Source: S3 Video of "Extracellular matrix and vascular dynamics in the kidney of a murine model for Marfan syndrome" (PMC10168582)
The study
The authors compare kidneys of wild-type mice with those of mgΔlpn heterozygotes, a mouse model of Marfan syndrome carrying a mutation in the fibrillin-1 gene (Fbn1). They examine tissue structure, extracellular matrix, and blood flow in large and small kidney vessels. Animals are 6-month-old C57Bl/6 males.

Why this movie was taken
It is the wild-type (control) recording of the kidney cortical microcirculation; a companion movie shows the Marfan model. It was filmed in vivo with a handheld-type Sidestream Dark-Field (SDF) video microscope, which the paper says images about 500 µm deep into surface tissue. It is a single greyscale view with no fluorescent marker or dye; in SDF imaging generally, haemoglobin absorbs the light, so vessels containing red blood cells look darker than the surrounding tissue. Such recordings were used to measure vessel density by diameter and flow velocity in microvessels about 4 to 15 µm wide. No clock or scale bar is visible in the frames supplied, and frame interval and pixel size are not stated.

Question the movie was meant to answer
How are the small vessels of the wild-type kidney cortex distributed, and how does blood move through them?

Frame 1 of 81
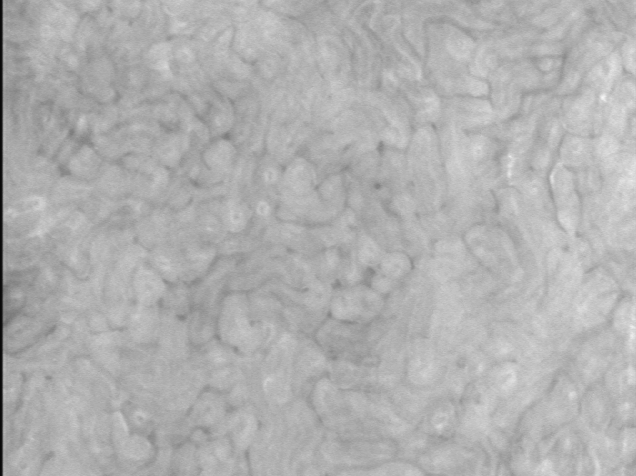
The outer kidney cortex of a living wild-type mouse is a tight packing of tubules, probably mostly proximal, threaded by peritubular capillaries. In the kidney generally, blood filtered in the glomeruli leaves by efferent arterioles into this low-pressure network. Its protein-concentrated plasma takes back the water and solutes the tubules reabsorb, while red cells supply oxygen for that transport. Each tubule therefore depends on capillaries lying against its wall. Fibrillin-1 microfibrils help give vessel walls and matrix their mechanical support, so this control sets the normal vessel distribution and flow against which the Marfan model is compared.

The network contains blood across the field: haemoglobin absorbs the light, so red-cell-filled capillaries appear as thin, dark, branching lines that outline paler, rounded or elongated tubule segments. The vessels bend with the tubules rather than running straight, and darker spots where several tubules meet are probably capillary junctions or vessels turning into the depth. Less distinct patches may hold vessels out of focus or briefly short of red cells, so they need not be unperfused. No glomerulus can be identified with confidence. A single frame shows where red cells are, but not whether or how fast they move.

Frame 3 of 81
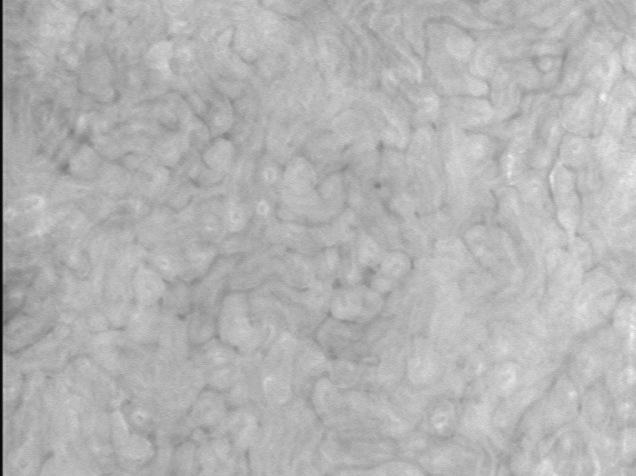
Blood is probably already moving through this capillary network, while its layout stays fixed: the same dark lines hug the same tubules, no vessel visibly opens, closes or changes width, and the tubules neither swell nor collapse.

The clearest sign is a fine branch that leaves the corner of the oval tubule right of the centre and heads toward the cluster of small tubule profiles below the centre. It contains a paler stretch, several capillary widths long, with a strongly absorbing stretch at its tubule end, and across these frames the pale part shifts toward the cluster. A plasma gap with a column of red cells behind it would look like this, although three frames are few to fix a direction.

Red-cell content also differs from moment to moment elsewhere. The junction on the lower side of a rounded tubule in the upper left cortex absorbs about half as much in frame 1 as in frames 2 and 3, while the junction just above it does not change. A line flanking the elongated tubule near the centre is slightly fainter by frame 3. Overall sharpness stays level, so a change in focal depth is not needed to explain these local differences.

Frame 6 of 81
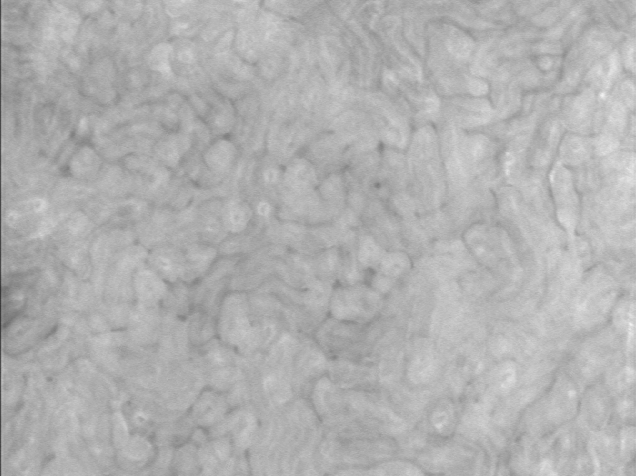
Red cells replace plasma in one peritubular branch here. In the fine branch running from the oval tubule right of the centre toward the cluster of small tubule profiles, the pale stretch is short by frame 4 and the same length of vessel is strongly absorbing by frame 5. The dark stretch behind it closed up from the tubule end, by about one to two capillary widths per frame, so blood in this branch probably flows from the tubule toward the cluster. The gap may be plasma alone or may include a white cell, which also leaves a pale interruption in a red-cell column.

The scaffold itself does not change: junctions persist, and no vessel visibly dilates, constricts or drops out. A line flanking the elongated tubule near the centre absorbs more by frames 5 and 6, undoing its slight fading at frame 3. That reversal within a few frames fits uneven passage of red cells through a narrow vessel better than any change in calibre. The pale tubule rings near the centre show no steady sharpening, so these frames give no sign of a focal shift. Speed in real units cannot be given without a scale and frame interval.

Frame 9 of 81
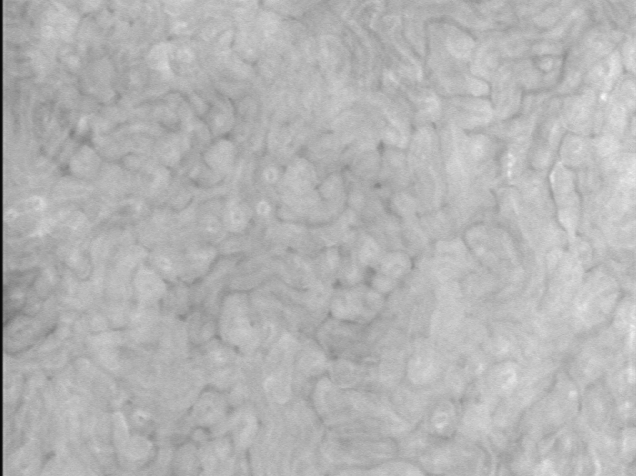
The peritubular capillaries remain filled, with small changes in red-cell content that reverse within a frame or two. The capillary beneath the lobed tubule near the centre is thin on haemoglobin at frame 6 and back to its usual absorption by frames 7 and 9. A dark spot beside that tubule does the opposite, weakening slightly around frame 7 and recovering by frame 9, and a line flanking the elongated tubule nearby becomes fainter by frame 9.

Gains and losses this close together and this brief fit red cells and plasma gaps dividing unevenly at branch points, as is known in other capillary beds. No vessel narrows visibly, so constriction is not needed to explain the fading.

Two changes affect the whole field and should not be read as local blood movement. The tissue shifts sideways by a fraction of a capillary width around frames 6 to 8, probably from breathing, pulse or the handheld probe, and returns by frame 9. Absorption also falls everywhere by about two per cent from frame 6 to frame 9. No red-cell column can be followed along a vessel in this interval, partly because frame 8 repeats frame 7.

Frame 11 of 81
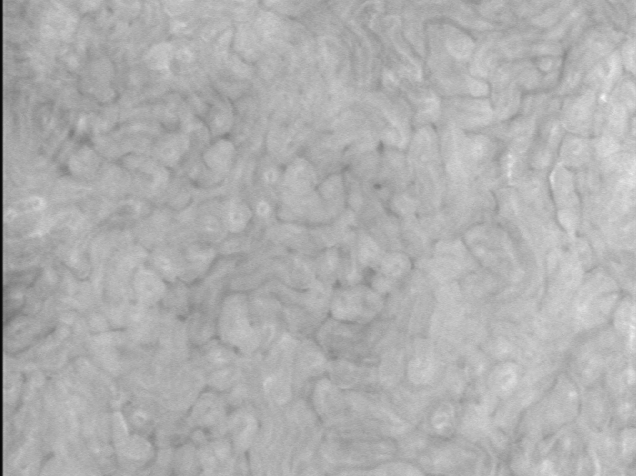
The cortical microcirculation keeps its layout and filling over these frames, but the whole field absorbs about 2.5 per cent more at frame 10 than at frame 9 and stays at that level at frame 11. All parts of the field change together, so this is not blood entering particular vessels. A similar slow lightening followed by a quick darkening ran through frames 1 to 5, so the change may be cyclic. An arterial pulse raising the blood content of the cortex would darken it quickly and evenly, but a fluctuation in lamp output or camera exposure would look the same, and the frames do not decide between them.

Against that background the individual vessels hardly change. The capillary beneath the lobed central tubule holds the same absorption from frame 9 to frame 11, and no branch is recruited or lost. The dark junctions between tubules persist, as expected if they hold more blood along the light path, for instance where capillaries meet or turn into the depth. No red-cell column can be followed along a vessel in this short interval.

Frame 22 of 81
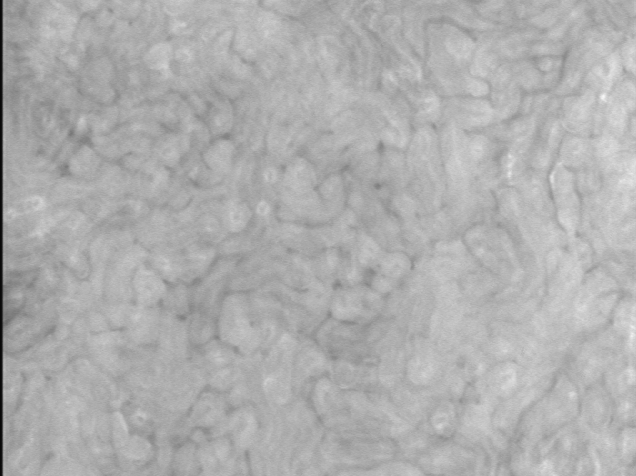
Blood can be followed through one peritubular branch in this interval. In the fine branch running from the oval tubule right of the centre toward the cluster of small tubule profiles, a pale stretch appears by frame 18, lies farther toward the cluster by frames 20 and 21, and is replaced from behind by a strongly absorbing stretch. A plasma gap pushed along by a column of red cells explains this order, and it means that blood in this branch leaves the tubule and runs toward the cluster. Tissue just beside the vessel shows no such movement, so a shift of the whole kidney is not the cause.

The junction on the lower side of the rounded tubule in the upper left cortex loses about half its absorption at frame 18 and regains it by frame 19, while the junction just above stays dark. A dip confined to one junction and one frame fits a plasma gap or white cell crossing it quickly.

Elsewhere the network is steady. The capillary beneath the lobed central tubule remains filled, every tubule I can compare keeps its shape and bordering vessels, and no vasoconstriction or capillary dropout is visible.

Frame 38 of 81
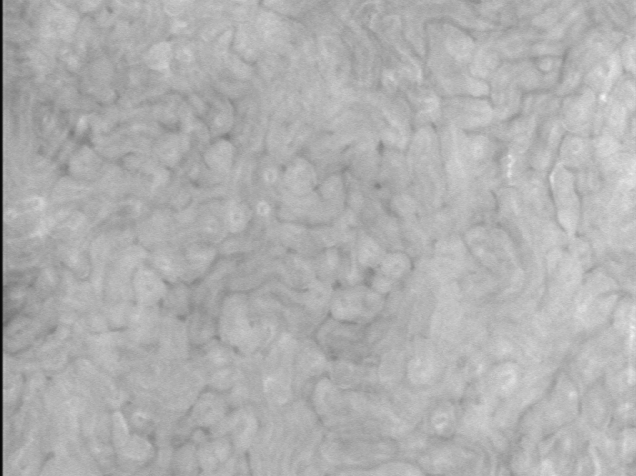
Red cells keep moving through an otherwise unchanging cortical network. In the fine branch between the oval tubule right of the centre and the cluster of small tubule profiles, a pale stretch creeps toward the cluster from about frame 25 to frame 30, with a darker stretch following it from frame 28. The direction matches the faster passage seen around frames 18 to 21, but this gap advances by less than one capillary width per frame. Flow in a single peritubular branch can therefore vary from moment to moment, perhaps as resistance changes where branches meet.

The junction on the lower side of the rounded tubule in the upper left cortex again loses more than half its absorption for one frame, frame 26, and is dark again at frame 27, as a quickly passing plasma gap would do.

The capillary beneath the lobed central tubule, the vessels beside the elongated tubule and those among the small tubule profiles hold nearly the same absorption at frame 38 as at frame 22, with no lasting dilation, constriction or loss of a branch. The kidney surface shifts slightly sideways and returns, probably with breathing or pulse. Several frames from 31 onward repeat the one before, so the later part adds little new evidence of movement.

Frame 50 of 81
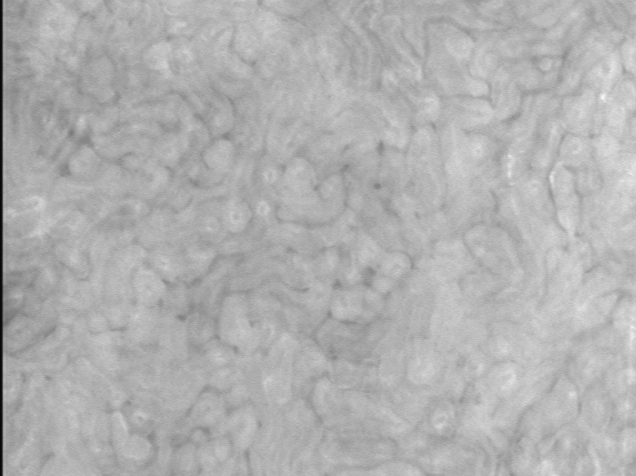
The cortical microcirculation remains filled with red cells, and no capillary visibly dilates, constricts or drops out. The capillary beneath the lobed central tubule, the junctions around the rounded tubule in the upper left cortex and the thin arc beneath a neighbouring tubule there absorb about as much at frame 50 as at frame 38. The small differences between single frames are no larger than the usual variation in these vessels, so they show neither recruitment nor loss of perfusion.

This interval says little about blood movement. Frames 40 to 44 are the same image repeated, and several others also duplicate their neighbour, leaving only a handful of separate views. A red-cell column or plasma gap that crossed a branch during this time could easily be missed, so its absence here does not mean the blood had slowed. What the separate views do show is that the vessel scaffold and its filling are the same before and after.

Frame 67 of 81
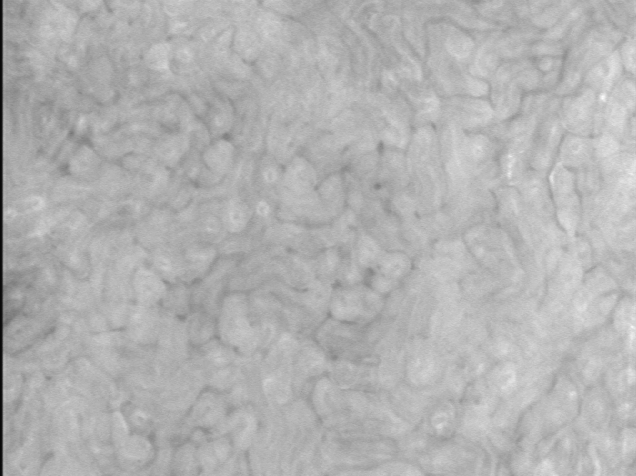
The peritubular capillaries stay filled with red cells, and no branch is lost or gained between frames 50 and 67. The same dark junctions sit around the rounded tubule in the upper left cortex and within the cluster of small tubule profiles below the centre, and the capillary beneath the lobed central tubule keeps its absorption. The fine arc in the upper left cortex varies a little from frame to frame without a trend.

Vessel contrast drops briefly in frames 53 and 54, in many vessels at once, while the kidney surface is displaced sideways, and it is back by frame 55. Tissue movement, probably from breathing or pulse, explains a loss shared by so many vessels better than a fall in perfusion does. Frames 55 to 60 are one image repeated, so steadiness across them carries no information, and no red-cell column can be followed with confidence in the frames that remain.

In rat kidneys, feedback from the tubule to the arteriole feeding its glomerulus makes blood flow oscillate at about 0.02 to 0.05 Hz [PMC2670312], or once every 20 to 50 seconds. This clip is probably too short to contain such a cycle, so steady filling here cannot show whether that control is active.

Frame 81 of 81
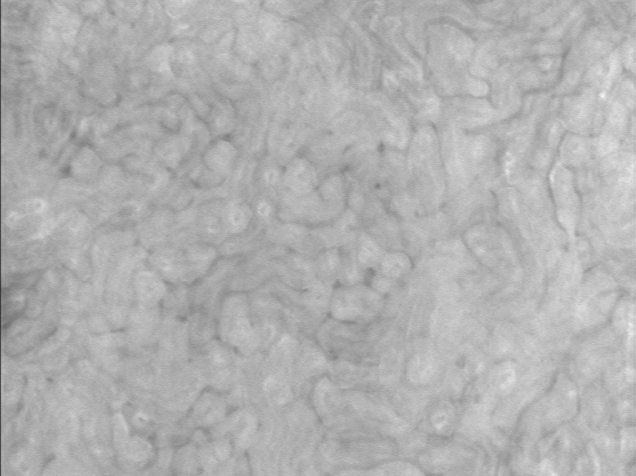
Blood movement is clearest near the end of the clip. In the fine branch running from the oval tubule right of the centre to the cluster of small tubule profiles, a pale stretch leaves the tubule end around frame 73, passes along the branch through frames 74 to 76 and nears the cluster by frame 77, with a strongly absorbing stretch filling the vessel behind it by frame 78. A plasma gap followed by a column of red cells travels here at roughly three to four capillary widths per frame. It is much faster than the gap that crept along the same branch around frames 25 to 30, so flow in one capillary is uneven while its direction holds.

The junction on the lower side of the rounded tubule in the upper left cortex loses more than half its absorption at frame 80 and is dark again at frame 81, while the junction just above stays dark. This repeats the one-frame dips at frames 18 and 26, as if gaps in the red-cell stream cross that vessel quickly.

The scaffold ends as it began, with no lasting dilation, constriction or lost branch. For the control, the movie therefore shows a dense, winding network around the tubules, steadily filled and perfused at least where columns can be followed. Real speeds need the scale and the frame interval.

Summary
In the kidney generally, blood leaving the glomeruli enters peritubular capillaries, which take back what the tubules reabsorb and deliver oxygen for that transport. In this wild-type cortex, red cells, seen through haemoglobin absorption, fill a dense network bent around closely packed tubules from frame 1 to frame 81. No capillary lastingly dilates, constricts or drops out, and no tubule visibly swells or collapses.

Within this fixed scaffold the blood moves. In a fine branch between the oval tubule right of the centre and the cluster of small tubule profiles, pale stretches, probably plasma gaps, travel toward the cluster with red-cell columns behind them, around frames 2–5, 18–21, 25–30 and 73–77. Speed varies from less than one to about four capillary widths per frame, while the direction stays the same. A junction in the upper left cortex loses about half its absorption in single frames (1, 18, 26 and 80) while its neighbour stays dark, as if gaps pass quickly.

Other vessels, such as the capillary beneath the lobed central tubule, keep a steady absorption. The surface also shifts slightly sideways and returns about every 9 frames, which reports movement of the kidney or probe, not blood flow. Eighteen of the 81 frames repeat the one before, mostly between frames 31 and 60, so the middle of the clip shows little.

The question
The movie answers the question partly. It clearly shows distribution: capillaries form a dense, winding, branching mesh along tubule walls, with dark junctions where several tubules meet. Frames 1, 22, 50 and 81 show the same arrangement. Vessel density and calibre cannot be given in real units without a scale.

For blood movement it shows direction and uneven passage in one branch, and brief gaps at one junction. A few other capillaries have changes that seem to run along the vessel, but less clearly. In most vessels red cells are too evenly packed, too fast or too faint to follow, so continuous perfusion there is likely but not shown. Real speeds need the scale and an even, known frame interval. In rats, SDF recordings of the same kind of vessel have been used to measure velocity from white cells passing through the red-cell column [PMC4056525]. The Marfan recording also shows gaps moving along capillaries, but one clip of each genotype cannot establish a difference.

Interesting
First, the whole field slowly lightens and then quickly darkens, by about 3 per cent, every 5 to 6 frames. The Marfan recording does the same about every 6 frames. A pulse of blood volume in the cortex is one explanation, and a fluctuation in lighting or exposure is another. Confidence is high that it recurs, low on cause. Recording ECG and respiration with the video, and filming a bloodless grey target, would separate them.

Second, the same branch carries gaps slowly at one time and several times faster at another. Pressure may shift between its two ends as neighbouring branches fill, or white cells may briefly hold up the column. Confidence is moderate for the variation, low for the cause. Labelled red and white cells filmed at high speed would tell.

Third, a few tubule profiles appear as pale rings with darker centres, near the centre and in the lower cortex, whereas most show no lumen. They could be open lumens of distal or collecting segments, or proximal tubules cut across. Confidence is low. Intravital two-photon imaging of a filtered dye, followed by segment-marker staining, would tell.

Fourth, many dark spots stay strongly absorbing throughout and may be vessels running into the depth. In rats, efferent arterioles that reach the surface are known as star vessels [PMC10495682], and draining venules are the alternative. Confidence is moderate for depth, low for vessel type. The arrival order of a fluorescent plasma bolus would distinguish supply from drainage.

